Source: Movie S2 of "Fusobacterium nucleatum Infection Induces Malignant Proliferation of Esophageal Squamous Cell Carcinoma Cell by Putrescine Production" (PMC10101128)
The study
The authors measure F. nucleatum (Fn) in patients' tumour and adjacent normal tissue, and culture the human esophageal squamous carcinoma cell line KYSE70 with the bacterium to test how it affects the cells.

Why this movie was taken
It is the Fn-treated half of a pair; Movie S1 shows KYSE70 without Fn. The file has no descriptive caption; it is taken as Movie S2 from the file order and the many small particles between the cells. 200,000 KYSE70 cells were seeded per the methods in 6-well plates 24 h earlier, then log-phase Fn (ATCC 25586) was added and the coculture filmed on a BioTek Cytation 1. The bacterial dose for this movie is not stated (400 per cell in other assays). Single panel, greyscale transmitted light, no fluorescent marker. The paper describes Fn as lying on the bottom of the dish. The printed clock runs from 0:00:00 to 57:01:04 (read as h:min:s); 84 frames, about 41 min apart on average. Scale bar 200 µm.

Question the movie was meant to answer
How do the number and behaviour of KYSE70 cells, and the bacteria around them, change over time in coculture?

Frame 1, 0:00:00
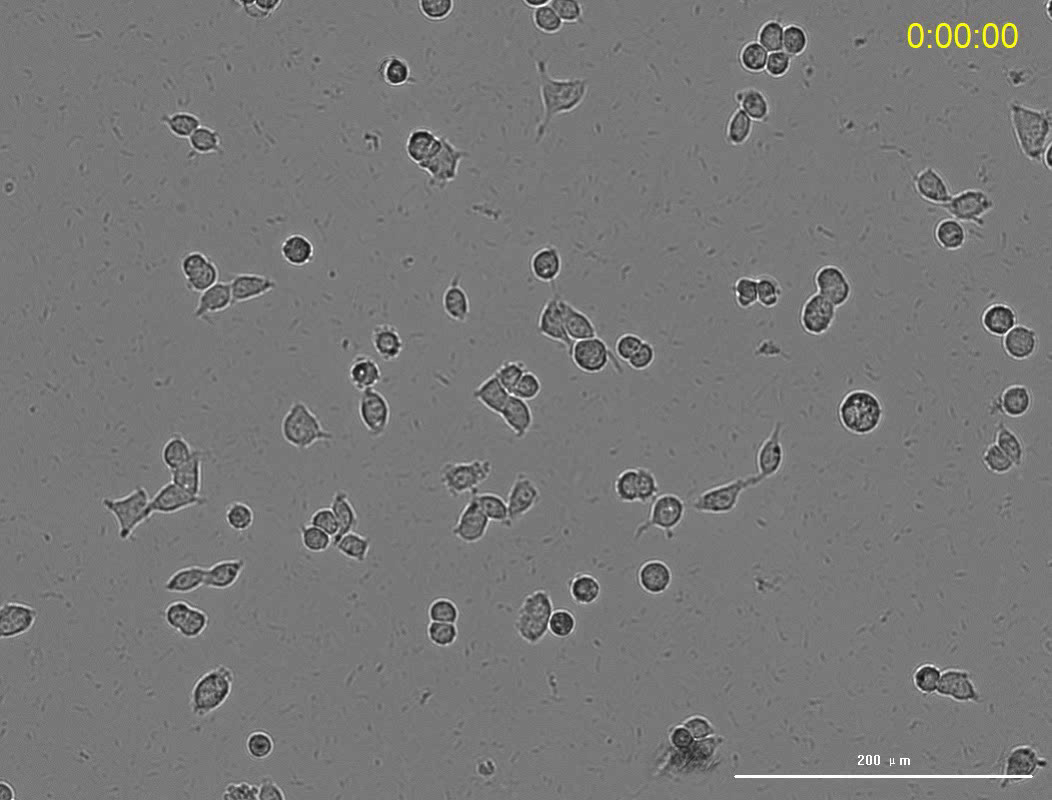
KYSE70 cells are squamous carcinoma cells of epithelial origin. They normally grip the dish through integrin adhesions, spread by pushing out actin-driven protrusions, hold neighbours through cadherin junctions, and divide until their islands merge. One day after seeding they are still sparse, lying singly or in groups of two to five with wide bare plastic between them, so they have ample room to multiply.

Attachment is uneven. Some cells are angular or spindle-shaped with pointed processes, while many are round, about 20 µm across. Rounding could mean incomplete spreading, mitosis or stress, and one frame cannot separate these. Touching round pairs may be recent daughters or cells that simply met. A few cells have knobbly, ruffled or blebbing edges, and one unusually large round cell is coarsely granular, perhaps multinucleate or vacuolated.

The short, thin rods scattered between them, several micrometres long, fit Fn, a non-motile anaerobe. Most lie dispersed, with a few small clumps; one dark mass against a cell group may be bacteria or debris. In other work, Fn binds epithelial cells through adhesins such as FadA and Fap2. The coculture tests whether such contact, or bacterial products, changes tumour-cell survival, division and movement, and whether the bacteria persist in aerated medium, where their growth is probably limited.

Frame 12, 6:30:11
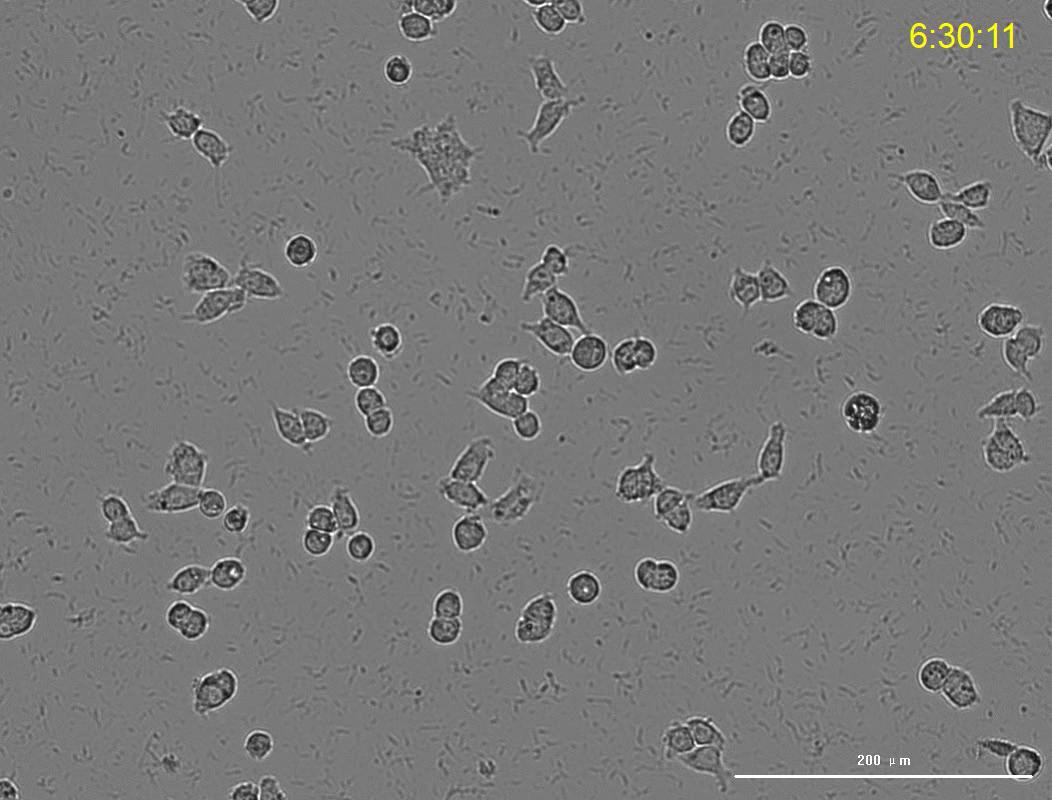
KYSE70 cells keep cycling through the first 6.5 h of exposure. About ten divide: a cell rounds up, as cells do when they release adhesions and stiffen their cortex for mitosis, and is soon replaced by two touching daughters. One isolated round cell has split by about 1 h, so some of the initial rounding was mitotic. Daughters of angular cells regain processes within 1–3 h, while other pairs stay round, which points to variable adhesion. One right-hand pair is a single outline again an hour after splitting; overlap or failed cytokinesis could explain it.

Two cells instead die or detach. A small dark round cell beside an oval one breaks up at 1 h and is gone by 2 h. Another rounds, blebs at about 2 h, fades and is gone by 6.5 h. The large granular cell shrinks slightly and its vacuole-like contents become coarser, possibly degenerating. Elsewhere blebs come and go on cells that persist, so blebbing alone does not mark death here.

Fn rods on the bare dish rise about 2.7-fold, fastest at first, probably mainly through settling of non-motile cells, though growth could add to it. They do not visibly concentrate on the tumour cells. The dark mass noted earlier left within 1 h, so it was loosely attached material.

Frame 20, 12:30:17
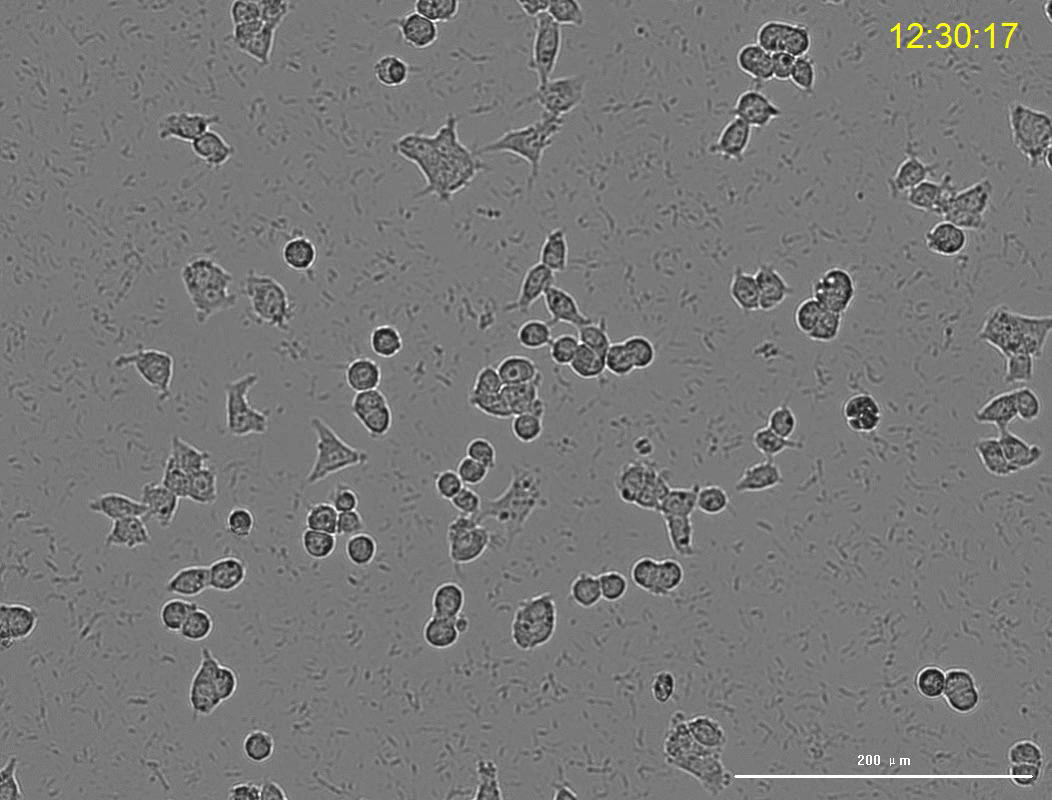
KYSE70 cells are still proliferating 12.5 h into coculture, so Fn exposure has not stopped the cycle. At least five more divide. In the central group, one cell rounds by about 9.5 h and is two daughters by 11.5 h, and its neighbour divides by 12.5 h, leaving a string of four small round cells.

Other cells are gaining adhesion and motility. A touching pair, probably sisters, extends processes, crawls apart while joined by thin tails, and separates by 12.5 h; a nearby trio also scatters. This implies actin-driven protrusion and weak or breakable junctions. KYSE70 filmed without Fn also stretch and form chains, so Fn is not needed for it. Some round cells flatten and grow processes, but several lone ones stay round and undivided for all 6 h, too long for ordinary mitosis, so they are probably poorly attached, arrested or stressed.

The vacuolated cell persists, without obvious lysis. Fn rods on the bare dish level off by about 9.5 h, at roughly three times their starting density, which fits a suspension that has finished settling better than continued growth. They stay dispersed, without gathering on the cells.

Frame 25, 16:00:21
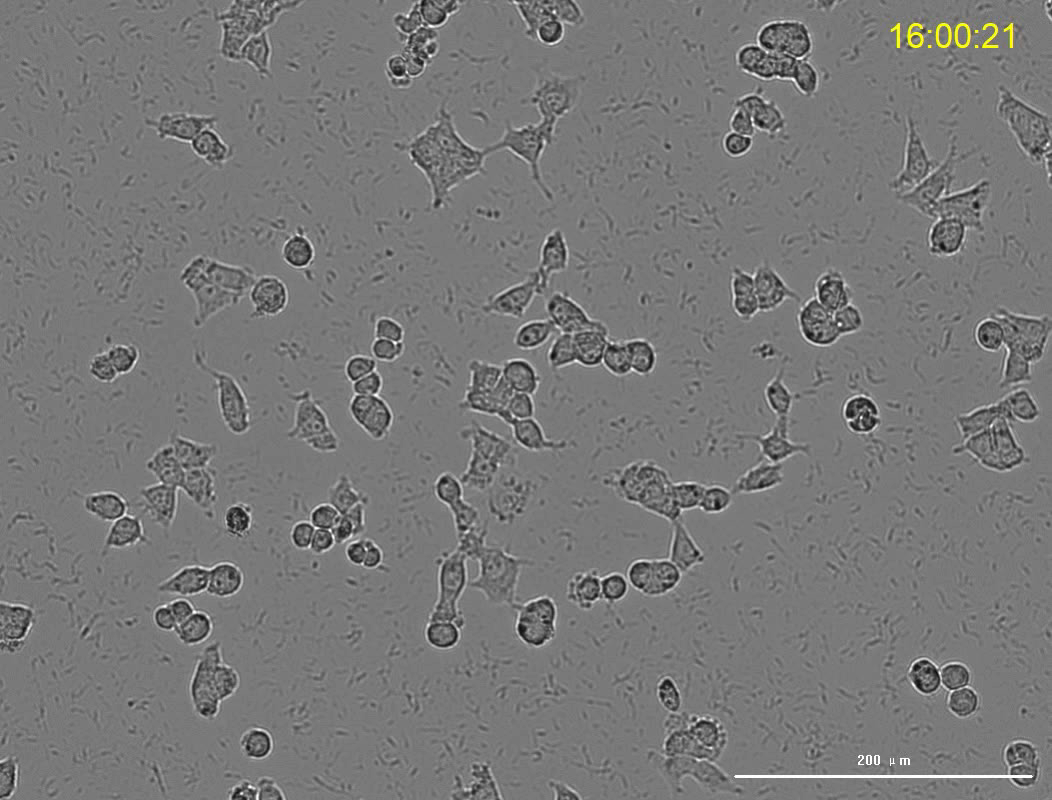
KYSE70 cells keep dividing through 16 h. At least five mitoses finish, several of them close together on the left-centre side. An angular cell there rounds by 15 h and is two daughters by 16 h. A lone round cell near the centre-left pair also splits between 15 and 16 h, so my earlier reading of persistent roundness as arrest or stress was too broad: some round cells are still cycling but loosely attached.

Adhesion also strengthens in places. Two daughters from the central string of four flatten within about 1–2 h into a broad, spread pair, while cells below them stretch and link into a chain. Spreading probably reflects new integrin adhesions and actin protrusion, and the chain suggests cell-cell contacts.

A few cells look less healthy. One lone round cell turns dark and knobbly by 15 h, and another in a pair blebs at 16 h; both could be early death, but neither has lysed. The vacuolated cell persists. Fn rods stay scattered on the bare dish with no gain in number. One cell at the left edge of the field carries a beaded patch from about 13.5 h, possibly rods it has gathered.

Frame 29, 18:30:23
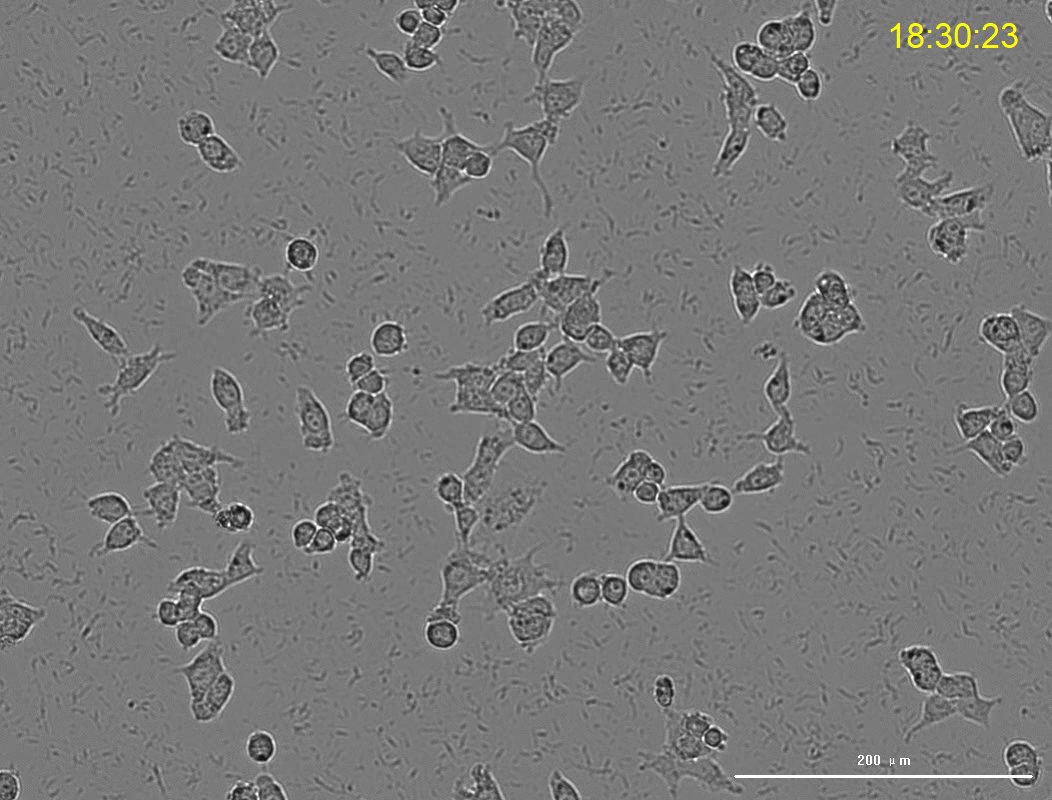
KYSE70 cells still complete mitosis and regain adhesion quickly at 18.5 h. The broad angular cell in the upper-centre island withdraws its edges and is an unusually large sphere, about 30–35 µm, by 17 h. At 18 h it lies as about three bodies, which respread by 18.5 h; multipolar division of a polyploid cell, or two daughters with a neighbour or large bleb, could explain this. A round cell beside the left island also divides, and its daughters bleb before flattening. Such blebbing is common at mitotic exit, when cortical tension is still high. The blebbing cell in the lower-centre pair, which I flagged as possible early death, is smooth again.

The two left-hand daughters stretch and crawl apart, so motility follows spreading. One round pair near the centre-left instead becomes a single round outline by 18 h, and the lone round cell at the bottom left is two bodies at 17 h but one at 18 h. Overlap is possible; in other work, weak integrin adhesion hinders the last step of cytokinesis and leaves binucleate cells (PMC6702736), which would suit these poorly attached cells.

The vacuolated cell disappears between 18 and 18.5 h, probably detaching or lysing. The dark knobbly cell persists. Fn rods stay scattered.

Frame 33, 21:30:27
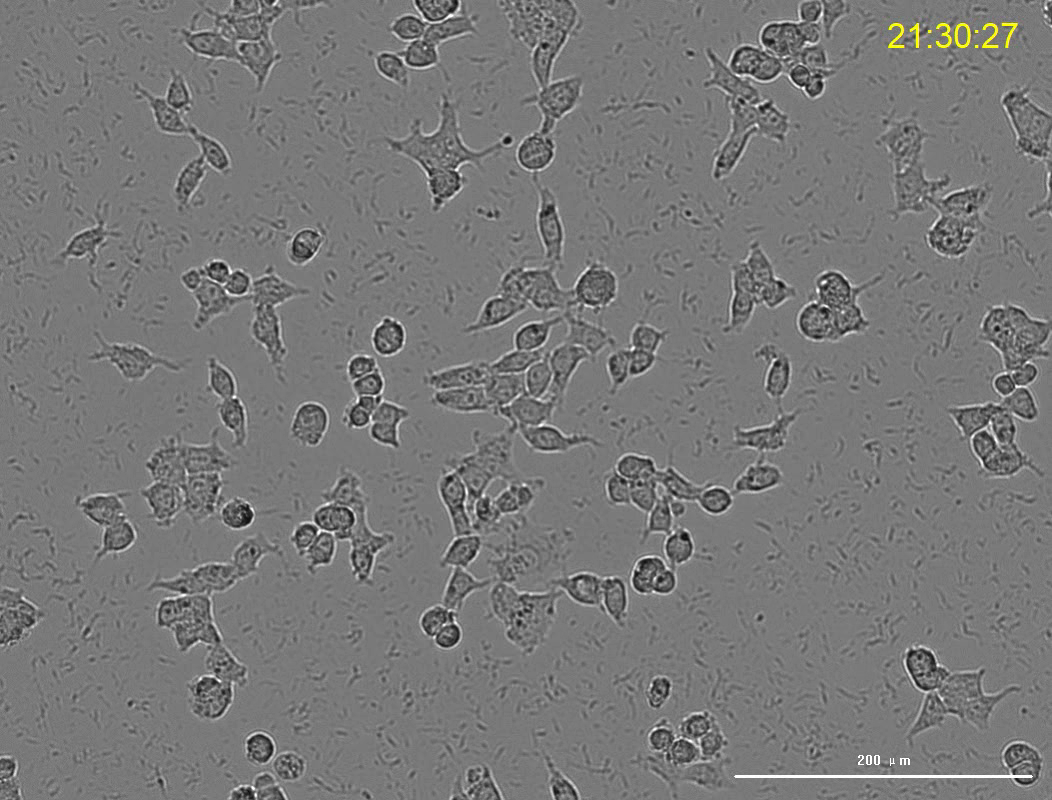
KYSE70 cells are going through a busy stretch of division, with at least seven finishing in 3 h, so Fn exposure still has not blocked the cycle. Both members of the upper-left pair divide by 20 h, and their four progeny become spindle-shaped and spread apart by 21.5 h. An elongated left-hand cell rounds by 20 h, splits by 20.5 h and has two stretched daughters an hour later. The angular cell at the central island's right edge follows the same course, its daughters blebbing before they flatten. This repeated timing suggests that mitotic rounding, cytokinesis and renewed integrin adhesion run normally in these cells.

The giant upper-centre cell does not divide as cleanly: by 20 h a broad star-shaped cell is back, with one small round and one granular cell beside it. Its division was probably unequal or partly regressed, though overlap is possible.

A pale, very flat cell in the centre gives way to smaller angular cells within an hour; fast division or incoming neighbours could explain this. A pale, globule-filled cell appears beside the bottom-left round cell by 20.5 h, probably drifting in while dying. The dark knobbly cell is smoother again, which weakens my early-death reading. Fn rods remain dense on dish that cells have not crossed.

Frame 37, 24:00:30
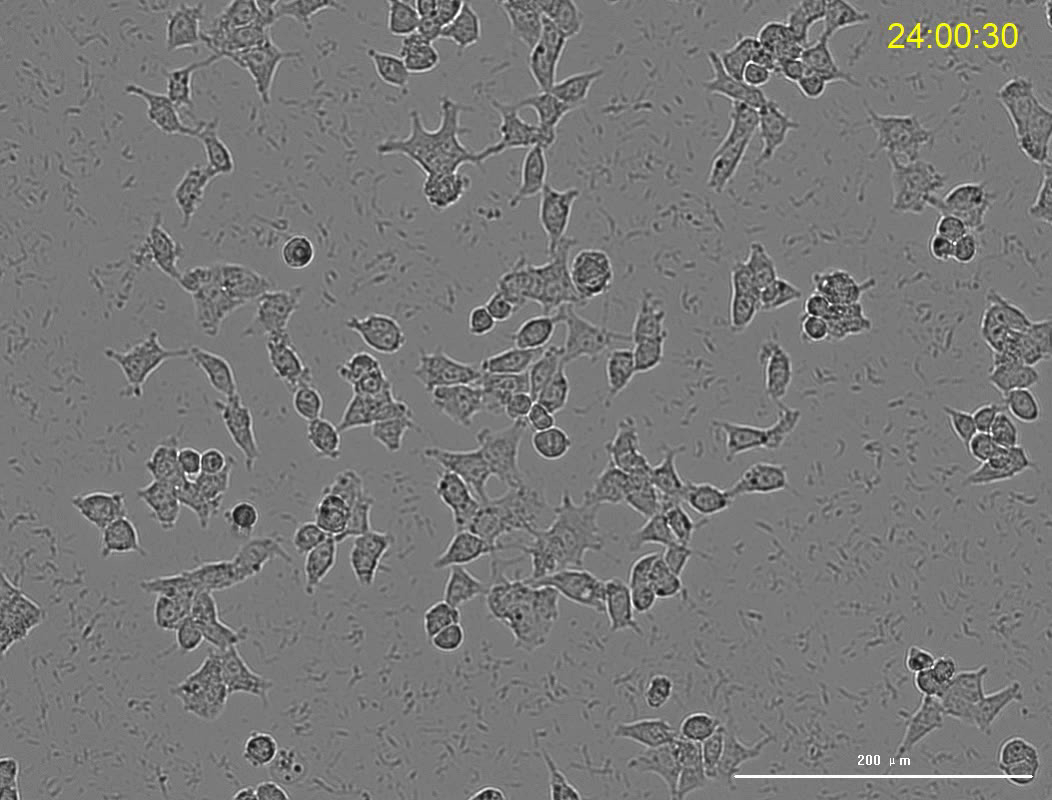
KYSE70 cells go on multiplying through 24 h, with at least six divisions in 2.5 h. The lone round cell left of centre splits by 22 h, and its blebbing daughters elongate over the next 1–2 h. In the central island, two cells round by 23.5 h and are small daughter pairs by 24 h, while their spindle-shaped neighbour rounds up, probably entering mitosis. Pairs also form in the left island and at the far right.

Spreading does not require division: the lone round cell near the centre-left flattens and grows a process without splitting. Nearby round cells become pale and thin within half an hour, so fast spreading may also explain the earlier pale-cell change.

At the bottom left, the globule-filled cell breaks into fragments by about 23 h, consistent with apoptosis, though one death cannot be attributed to Fn. The dark knobbly cell survives.

The tumour cells also begin to change the bacterial layer. A migrating cell at the left crawls through a patch of rods, and by 22–24 h the dish still exposed there holds about half the earlier rod density, while an uncrossed patch nearby is unchanged. The cell is probably picking rods up or pushing them along.

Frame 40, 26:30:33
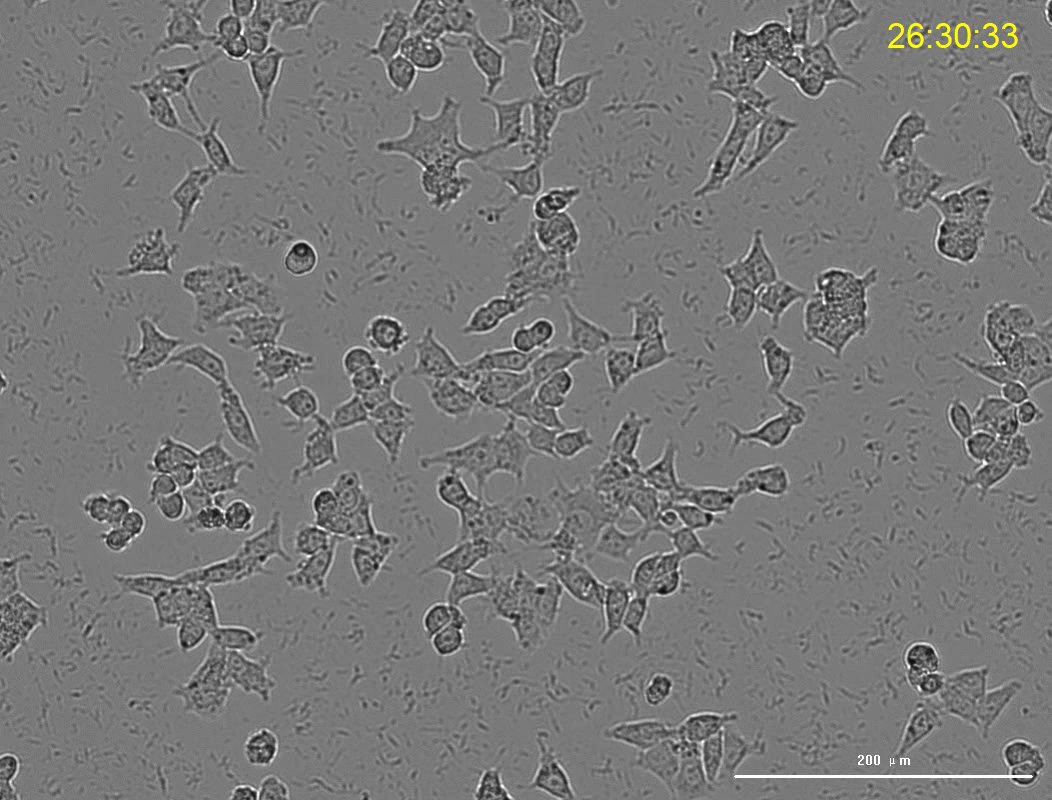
KYSE70 cells divide in another dense burst, with about nine apparent divisions in 2.5 h, so 26 h with Fn has not blocked the cycle. Beside the left island, the neighbouring pair round up together by 25.5 h and are four cells by 26.5 h, as expected if they are sisters whose cycles stayed in step. The cell that rounded beneath the central island splits by 25 h, and its daughters are flat and angular within another half hour to hour. Other cells instead tighten contacts: small round cells in two right-hand clusters merge into compact groups with smooth outer edges, probably through cadherin junctions. Untreated KYSE70 form such compact groups too.

The dark knobbly cell becomes two dark, blebbing bodies by 25.5 h; division is likelier than breakup, but uncertain. The lone cell that had spread near the centre-left retracts and blebs. The round cell above the left island shows a dark body inside a paler rim that shifts from side to side, suggesting something loose in a vacuole.

The left-hand migrating cell now gathers Fn: by 25 h it carries a beaded clump, and the dish around it is thinning of rods. Rods it has not reached lie unchanged, so these bacteria move mainly when cells move them.

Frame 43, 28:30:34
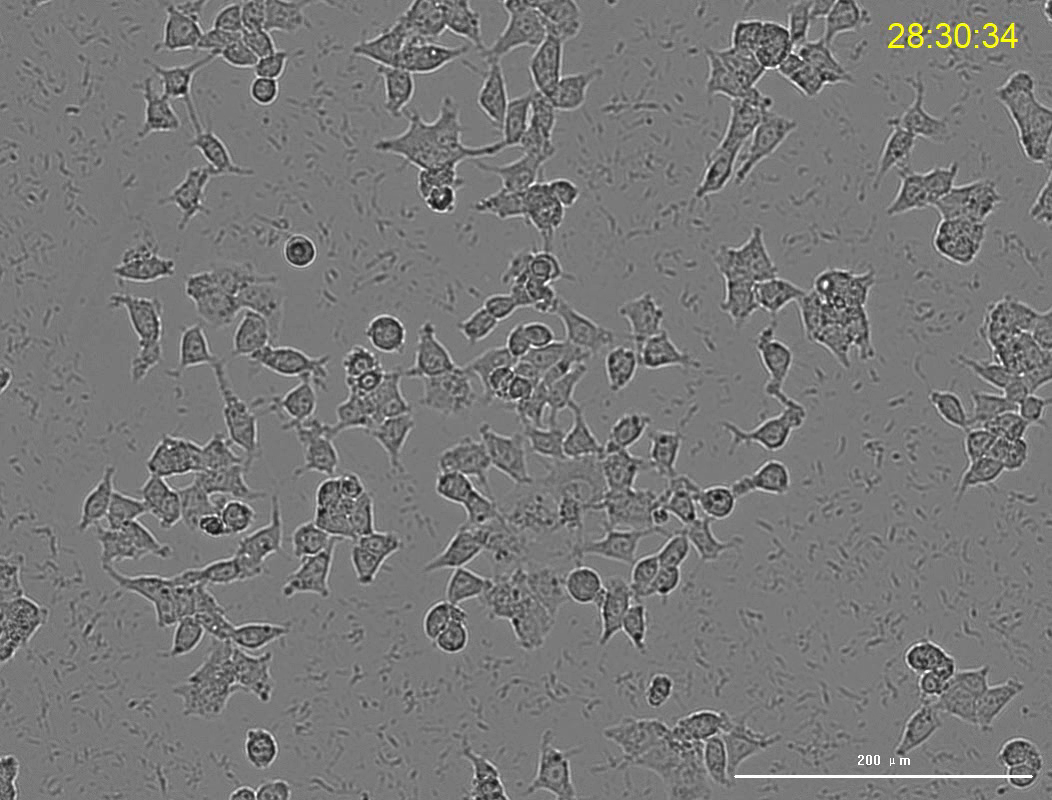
KYSE70 cells continue cycling through 28.5 h, with about four divisions completed or apparent, and their daughters readily regain adhesion. The four-cell group beside the left island, round at 26.5 h, begins flattening by 27 h and is angular by 27.5 h, probably through renewed integrin adhesion and actin protrusion. A spindle-shaped cell near the upper left rounds by 27.5 h and is two by 28.5 h, and a round cell in the central island also splits. At the right, a flat cell appears to become two round cells by 27.5 h, which have spread an hour later. Newly rounded cells below and beside the central group may divide next.

The lone blebbing cell near the centre-left becomes smooth but stays round and undivided, leaving delayed mitosis or poor attachment possible. Just below it, a round pair now blebs; its fate is unclear. The two dark bodies neither spread nor disperse, so I cannot confirm that they are healthy daughters.

The left-hand cell keeps its beaded clump piled on one side while its other edges stay smooth, and the bare dish around it holds about a third of its earlier rod density. This fits rods being hauled onto or into the cell. Elsewhere rods stay scattered.

